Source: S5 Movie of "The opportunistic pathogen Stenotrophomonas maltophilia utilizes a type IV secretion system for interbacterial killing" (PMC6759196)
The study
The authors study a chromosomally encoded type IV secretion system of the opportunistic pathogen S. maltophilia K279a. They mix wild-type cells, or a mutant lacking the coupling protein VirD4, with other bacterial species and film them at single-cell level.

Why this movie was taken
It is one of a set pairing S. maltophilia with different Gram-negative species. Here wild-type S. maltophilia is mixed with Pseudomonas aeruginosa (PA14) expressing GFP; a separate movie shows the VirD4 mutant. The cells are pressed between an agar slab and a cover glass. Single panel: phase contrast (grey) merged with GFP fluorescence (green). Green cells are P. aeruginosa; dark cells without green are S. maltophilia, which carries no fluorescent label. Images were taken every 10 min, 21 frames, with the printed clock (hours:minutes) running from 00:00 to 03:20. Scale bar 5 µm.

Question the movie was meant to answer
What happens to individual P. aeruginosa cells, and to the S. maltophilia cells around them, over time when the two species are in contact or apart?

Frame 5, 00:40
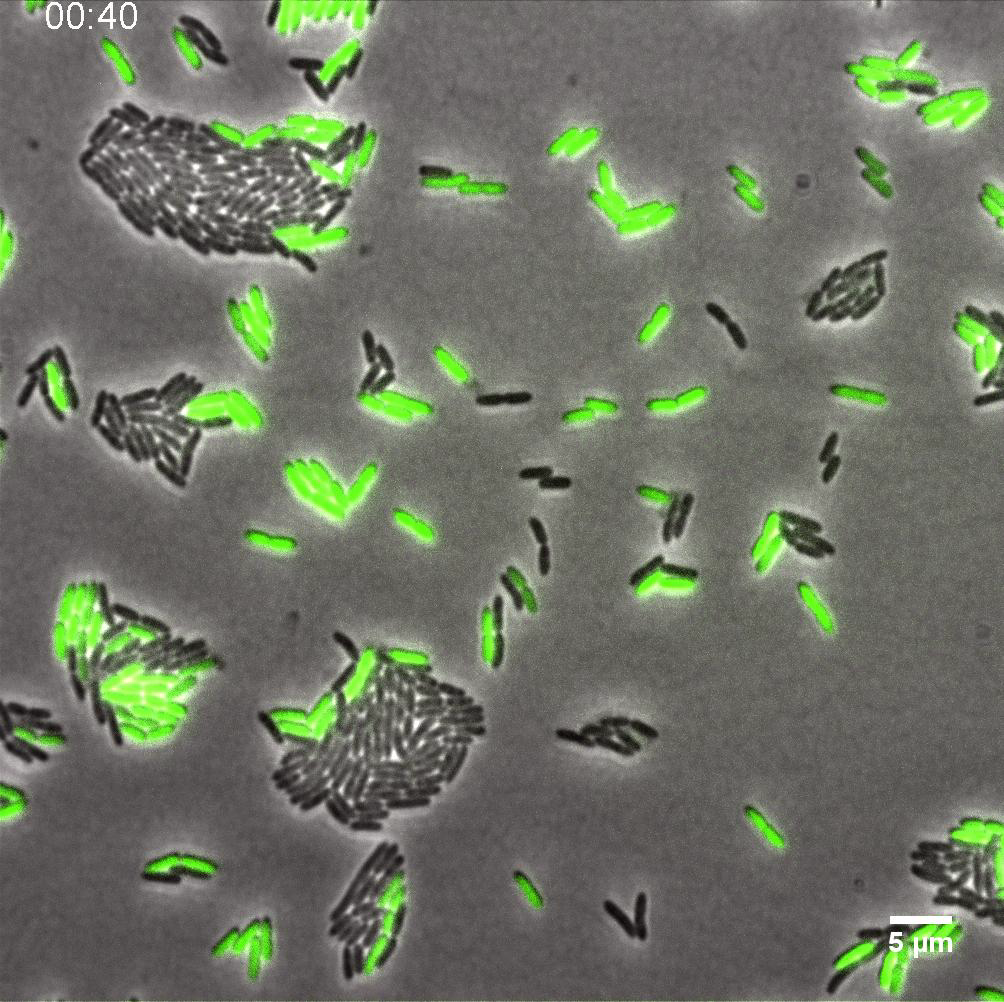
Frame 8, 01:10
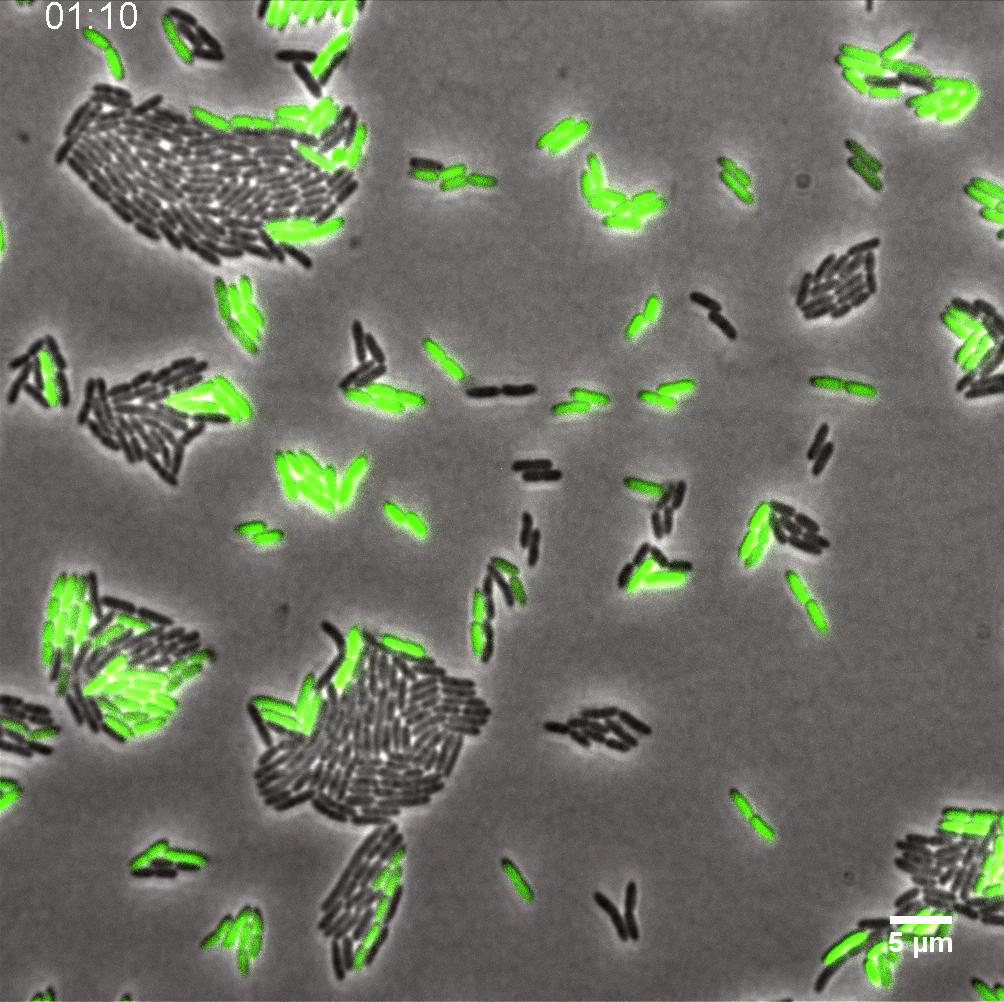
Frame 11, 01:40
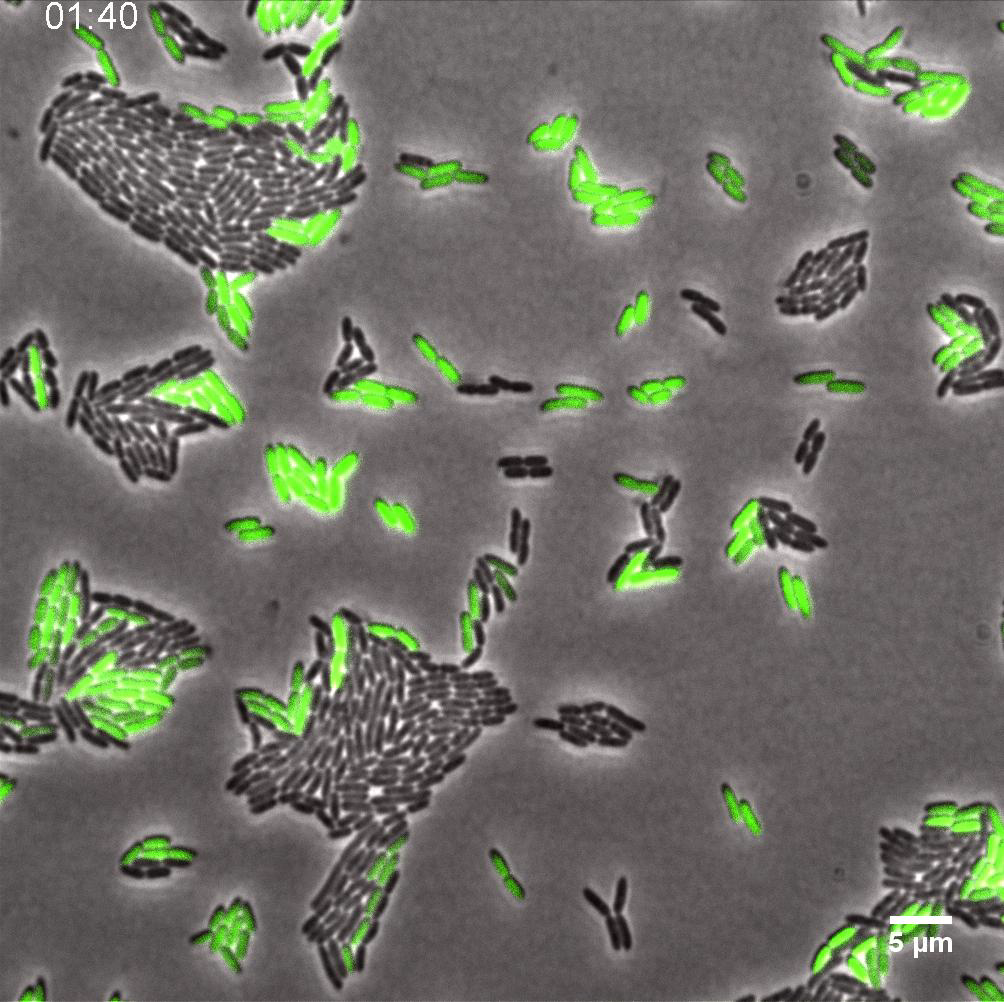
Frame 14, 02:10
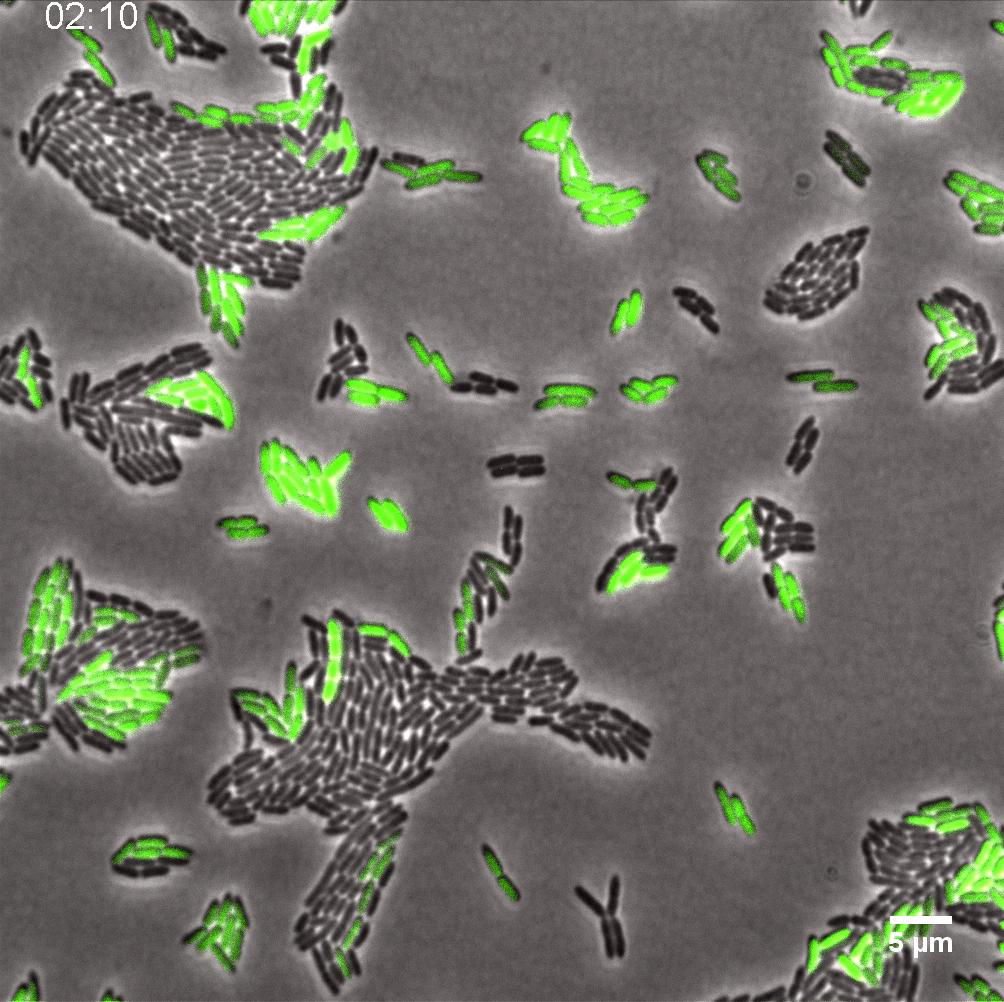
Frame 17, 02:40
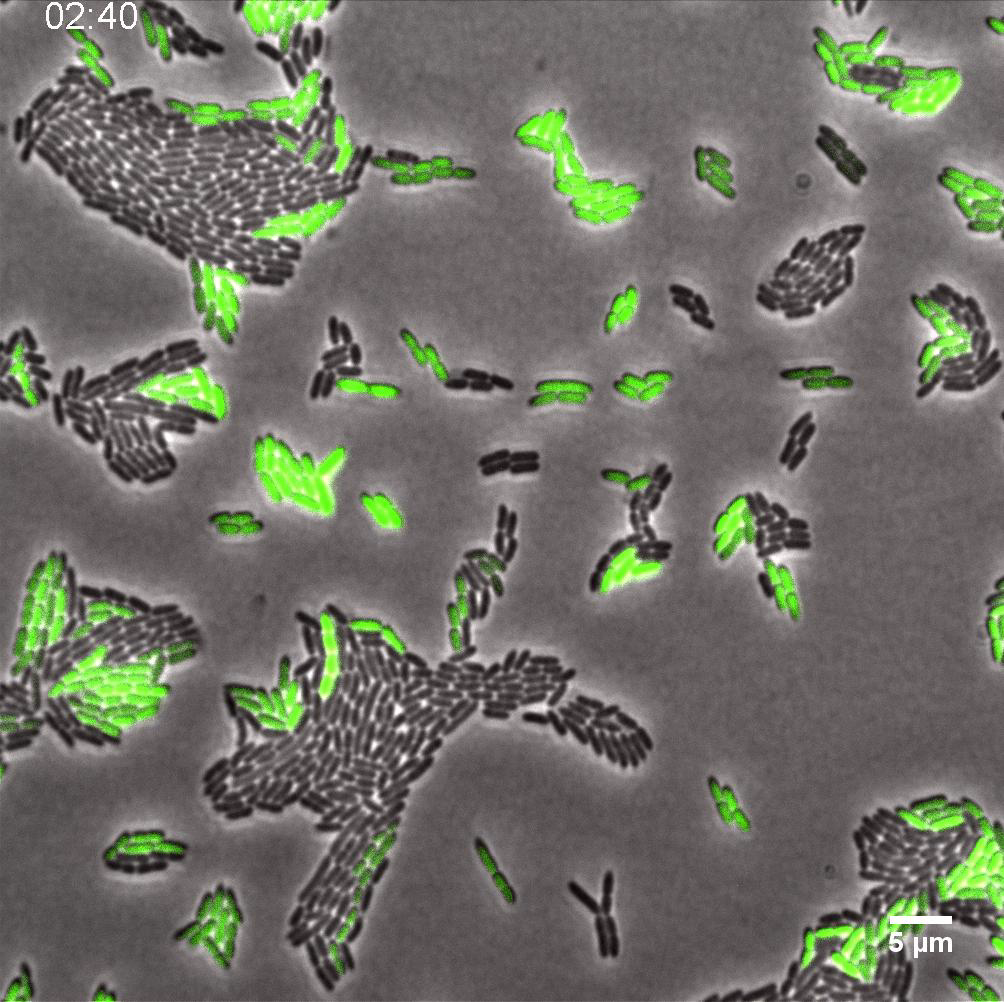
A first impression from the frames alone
Touching P. aeruginosa turn into GFP-filled spheres and wait very different times before vanishing. Seen: three P. aeruginosa bordering S. maltophilia change from rod to sphere (the first between 00:50 and 01:00) and keep their GFP. They vanish after roughly 10 min in one case and about 80 min in the longest. Established: a rod that loses its peptidoglycan cage rounds up while its membrane still holds. Inference: wall failure and membrane failure are separate steps. The long wait means some injured cells could be metastable spheroplasts, perhaps able to repair or to resist osmotically. A second effector or a further delivery may finish them.

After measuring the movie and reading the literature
Two attacked Pseudomonas became balls before bursting
In one movie, 2 of about 10 clearly lost Pseudomonas cells were seen as round, GFP-filled balls before they vanished, one for under 20 minutes and one for 30 to 50 minutes; what cut their walls was not tested.

The question is whether P. aeruginosa cells beside S. maltophilia pass through a rounded, still-closed stage before they burst, and whether it lasts very different times. What cut the wall cannot be tested here: there is no wall label, membrane dye, z-stack or effector mutant in P. aeruginosa co-culture, and only one wild-type movie.

Of about ten clear losses, two passed through a clear ball, one through a compact body, and seven were rods in the frame before. The clearest ball is in the bridge above the upper cluster: a rod at 02:10, a ball 1.49 µm wide at 02:20, gone at 02:30. Its volume matches the rod, as expected if the wall gives way and the membrane holds. Its sister is a rod at 02:30 and gone at 02:40, so any ball stage can fall between frames.

The long-lived cell, at the end of the upper cluster, has two phases that the first reader merged. From 01:00 to 01:30 it is a small, phase-dark disc (1.13-1.18 µm when well separated) with about half the volume that the rod should give as a sphere. At 01:40 it abruptly becomes a larger, pale ball of 1.46-1.61 µm, gone at 02:20. The ball lasted 30-50 min. The disc may be a rod standing on end. The third body, between two arms of the middle-left cluster, stays compact and angular, nearly round only at the end, and leaves speckled debris. So the quoted 80 min is an upper reading, and the spread of waits rests on one cell against one. GFP is saturated, so leakage cannot be excluded.

No convincing ball appeared in the VirD4-mutant movie, but it had only one clear loss, a rod, so it cannot show that balls need the T4SS. That loss contradicts its caption and shows P. aeruginosa can vanish without the T4SS. Klebsiella, Typhi and E. coli showed no clear ball, but the numbers do not establish a species difference; the X. citri movie was not viewed.

The sequence is known. P. aeruginosa rods round and explode when their own endolysin cuts the wall, usually within a minute, sometimes much later. A lysozyme-like effector of the sister T4SS makes X. citri spheroplasts. The source paper scores lysed or not, notes that lysis time varies, and describes no rounding in the passages read.

Best reading: two spheroplasts of different lifetime before lysis, cut by an injected effector or by the prey's own endolysin. Repair, osmotic resistance and a second hit remain speculation.

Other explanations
(a) Rod tipped on end for the wedge cell's early disc (frames 7-10), perhaps also the third body: about 50%. For: width only a little above rod width (9-12 px), darker in phase, half the expected ball volume, crowded pocket, abrupt switch at frame 11. Against: somewhat wider than a rod; no return to a flat rod. A condensed cell or a single daughter fits too. Cannot be decided in one plane. Does not explain the large pale balls.
(b) P. aeruginosa's own explosive lysis (endolysin), spontaneous or provoked by attack, as the wall-cutting agent: about 30-40%. For: same rod-ball-burst sequence with some long-lived balls; one bright GFP rod vanishes in the deltavirD4 control between frames 14 and 15, so T4SS-independent loss occurs. Against: 86% of those balls last under 60 s; no ball found in S17. I did not measure whether losses depend on contact.
(c) Chance: 2 balls in about 10 losses here against 0 in the 24 K. pneumoniae crops gives about p = 0.08 if all 24 are counted as losses (my arithmetic), so a species difference is not established.
(d) Drift, focus, bleaching: under 3%; neighbours unchanged in the same frames. Compression blur makes diameters uncertain by about 1-2 px.

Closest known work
Nearest, opened: PMC4834629. P. aeruginosa rods become round in under 5-10 s, 86% of 150 round cells explode within 60 s, some last much longer, round cells exclude a dead stain, wall cut by endolysin. Same: species, sequence, variable wait, wall failing before membrane. Differs: biofilm alone, no attacker. Left as new: only that one cell beside a T4SS attacker stayed a ball for 30-50 min.
PMC10933484 (opened): X. citri without immunity to its lysozyme-like T4SS effector turns from rod to spheroplast; PI entry coincides with rounding. Same: effector family, shape change. Differs: self-poisoning, and the membrane leaks at rounding, whereas here GFP remains visible.
PMC6536674 (opened): review of these T4SSs and their wall-cutting effectors.
PMC8262851, PMC11253643 (not opened, search abstracts only): S. maltophilia T4SS effectors kill other bacteria including P. aeruginosa; I cannot say whether their full text describes rounding.

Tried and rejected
GFP intensity over time: rejected, green saturated and green-minus-red follows phase darkness. Inscribed-circle diameters: leaked into neighbours, replaced by radial half-maximum circle fits. Unregistered loss detection: 255 hits, mostly drift; registered version gave 18. Round-object detector alone: hundreds of false hits from cell ends and pairs; used only to rank crops. Bottom-right 'disc' at frames 6-11: the printed scale bar. Withdrawn on checking: that balls are special to P. aeruginosa (about p = 0.08) and that losses cluster at contacts (not measured).

